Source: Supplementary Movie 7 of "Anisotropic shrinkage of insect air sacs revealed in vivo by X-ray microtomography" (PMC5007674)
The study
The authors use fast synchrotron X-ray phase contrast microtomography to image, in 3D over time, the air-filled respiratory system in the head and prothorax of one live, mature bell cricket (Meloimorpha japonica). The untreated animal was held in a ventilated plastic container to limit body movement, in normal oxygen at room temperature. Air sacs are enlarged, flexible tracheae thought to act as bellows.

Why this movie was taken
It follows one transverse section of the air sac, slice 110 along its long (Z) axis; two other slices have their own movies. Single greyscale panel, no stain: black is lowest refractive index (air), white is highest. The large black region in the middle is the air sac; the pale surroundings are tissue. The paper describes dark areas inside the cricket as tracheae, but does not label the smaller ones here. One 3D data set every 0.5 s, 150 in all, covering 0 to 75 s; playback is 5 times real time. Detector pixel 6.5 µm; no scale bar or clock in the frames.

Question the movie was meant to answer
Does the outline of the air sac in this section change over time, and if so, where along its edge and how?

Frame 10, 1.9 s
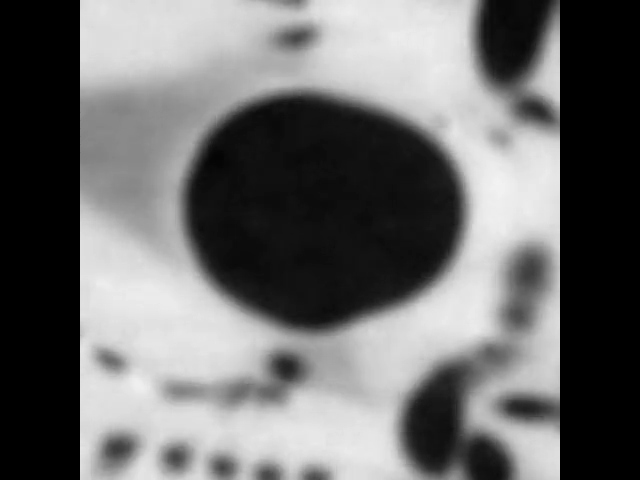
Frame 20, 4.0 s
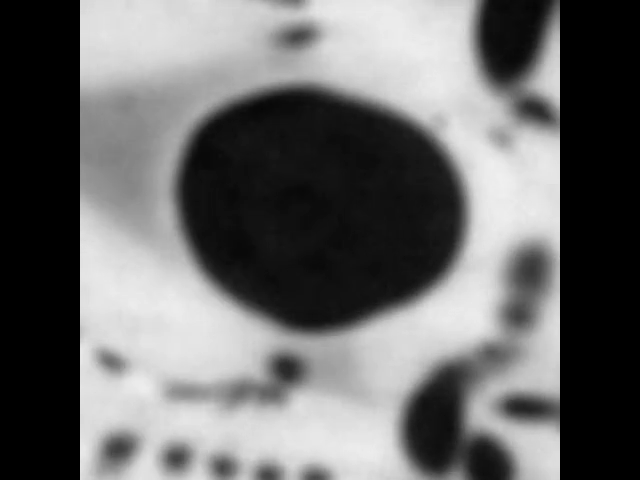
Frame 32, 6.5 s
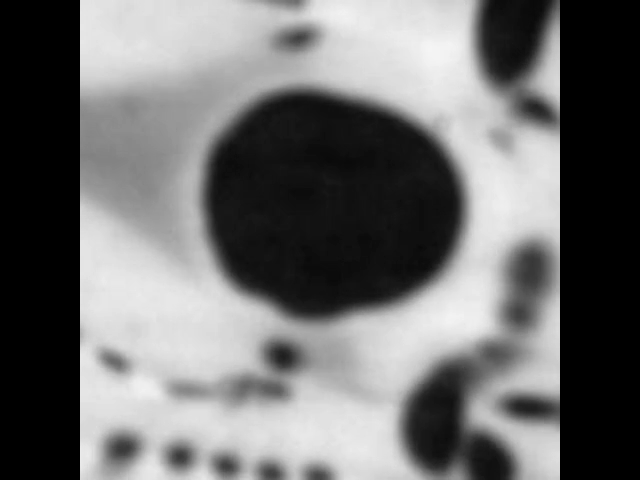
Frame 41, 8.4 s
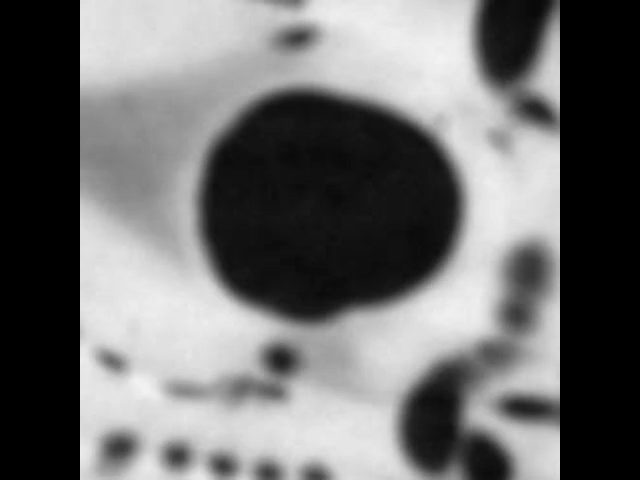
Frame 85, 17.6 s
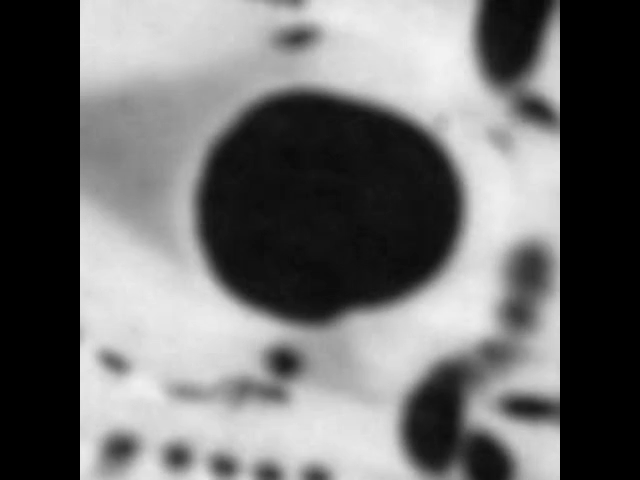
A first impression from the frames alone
Each corner follows an ordered sequence: the upper right wall presses in, then the upper left wall is pushed or pulled out. Seen in this movie, as logged in the notes: the upper right wall dips inward about half a second to a second before each corner. During some corners the upper left wall moves outward while the left wall below it retreats (14.1 and 47.2 s). From the notes on the companion movies: the section at slice 180 shrinks by about 2.5-5% around every corner, and slice 290 joins clearly in four. Inference: a local compression may pass over or along the sac and drive air or neighbouring tissue into the softest part of the wall. A tether pulled by a muscle could also form a point with straight flanks. The delay is only one or two scans, so direction and speed are poorly resolved.

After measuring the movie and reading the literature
Cricket air sac twitches in a fixed order
In one cricket, all seven quick twitches of an air-filled chamber seen in 75 seconds began with a dent on one side of a low section, followed half a second to a second later by a sharp outward corner on the other side, while the chamber's slower 8.7-second squeezing went on; what drives the twitches is untested.

The chamber filmed in this cricket does two things. Its hind part swells and shrinks about every 8.7 s. On top of that, seven times in 75 s, its wall makes a quick local pulse. The first reader said that the upper right wall presses in before the upper left wall forms a corner. In this one recording that holds in seven of seven pulses, with no unpaired dip or corner. The dip leads by one or two scans; shifted dip times rarely match this (p = 0.013). Dips are about 4 px against noise below 1 px. The corner moving out while the wall below clearly retreats is seen in two of seven.

Three aligned sections show more. The dip reaches the right side of slice 110 0.4-0.8 s after the upper right. About when the dip starts, slice 180's upper right bulges out. Slice 290's lower left bulges out before slice 180's upper left and slice 290's top press in, around the time of the corner. These last steps are too close to rank at 0.5 s per scan, and each wall angle is sampled at a slightly different moment. A late press of the left walls occurs in three of seven. No locking to the slow rhythm was found, but only five pulses could be tested.

A pure shift of the sac explains 29% of the motion at slice 110 during the corner and about 20% at slice 180 when it dents, but 54-77% at slice 290. The large trachea beside slice 110 barely moves; one beside slice 180 and one beside slice 290 shift by 4-5 px. So part of the pulse is shared tissue movement, and part is local deformation.

The cause is untested. An ordered local contraction fits best. Onsets do not run steadily between sections, so a compression passing along the sac is not shown. Displaced air and a pulled tether cannot be separated: slice 180 shrinks in seven of seven pulses, but area change at slice 110 is confounded by the slow cycle.

The source paper plots the pulses as area and volume changes and shows the corner's outward velocity once. It does not report the dip, the pairing or the order, and calls the right edge nearly still.

One reading deserves a check. The chamber is single, midline and blind towards the head, with no visible tracheal junction in the imaged region and thin tracheae on its surface. It could be an air-filled foregut; the locust foregut moves rhythmically and pumps air at the moult. This is inference only.

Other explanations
1. Displaced air alone bulges the softest wall (about 0.25 as sole cause). For: slice 180 shrinks in 7 of 7. Against: a sharp point is not what even pressure gives; neighbouring wall retreats in 2 of 7; slice 290 shrinks clearly in only 4 of 7. The area test at slice 110 is confounded by the slow cycle.
2. Rigid movement of sac, neck or head (about 0.15 as full cause). For: a shift explains a median 77% of early and 71% of later motion at slice 290, 63% of the early motion at slice 180, and 56% at slice 110 at the dip; some tracheae shift 4-5 px. Against: only 29% at slice 110 during the corner and 19-21% at slice 180 when it dents; the large trachea beside slice 110 moves 0.3 px or less on average. Slice 110 fits include the slow rhythm. A partial shift is real, and tilt through the fixed slice plane is untested.
3. Tomography motion artefact (about 0.03 for the pairing; higher for sub-scan delays). For: 1-2 px alternating jitter; motion within a scan; angle-dependent sampling. Against: 7 of 7 repeats, about 4-20 px, over several scans and on both odd and even scans.
4. A fixed part of the 8.7 s cycle (about 0.05). Against: scattered phases, five events only.
5. Air-filled foregut contractions (about 0.25): a version of the best explanation; see novel case.

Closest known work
Nearest: PMC5007674, the source (opened, read in full). Same pulses as areas, volumes and one velocity snapshot. Left as new: the dip, the 7 of 7 dip-then-corner pairing and the timing between walls.
PMC3429060 (opened, passages): locust foregut movements, driven by stomatogastric rhythms, pass food and pump air into the gut at the moult. Similar in being rhythmic and local; differs in species, preparation and lack of imaging of such a chamber.
PMC3061581 (opened, passages): Manduca pupae by magnetic resonance, air sac compression with hemolymph filling the space, and gut peristalsis; no wall sequence.
PMC11418177 (abstract only): flight-driven hawkmoth ventilation. Aboelkassem and Staples (phase-lagged tracheal contractions, cited by the source) not opened.
Searches in checks found no such sequence, in openly licensed papers only.

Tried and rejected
Dips without corners: 0 of 7. Rigid shift as the whole cause: rejected at slices 110 and 180 during the corner, not at 290. Steady lengthwise wave: onsets not in slice order. Phase locking: not detected, low power. Area as a test of displaced air: confounded by the slow cycle. Late left wall press: only 3 of 7. A check failed on a library error and was redone in a check. Negative onsets listed in a check for the left walls of slices 180 and 290 are events where that movement is absent; one early onset (-1.39 s) at 105-115 deg of slice 110 is slow-rhythm contamination. The last event is cut off by the file end, which biases its baseline. Not run: full 3D wall map, angle-dependent timing correction, tilt of the sac through the slice.

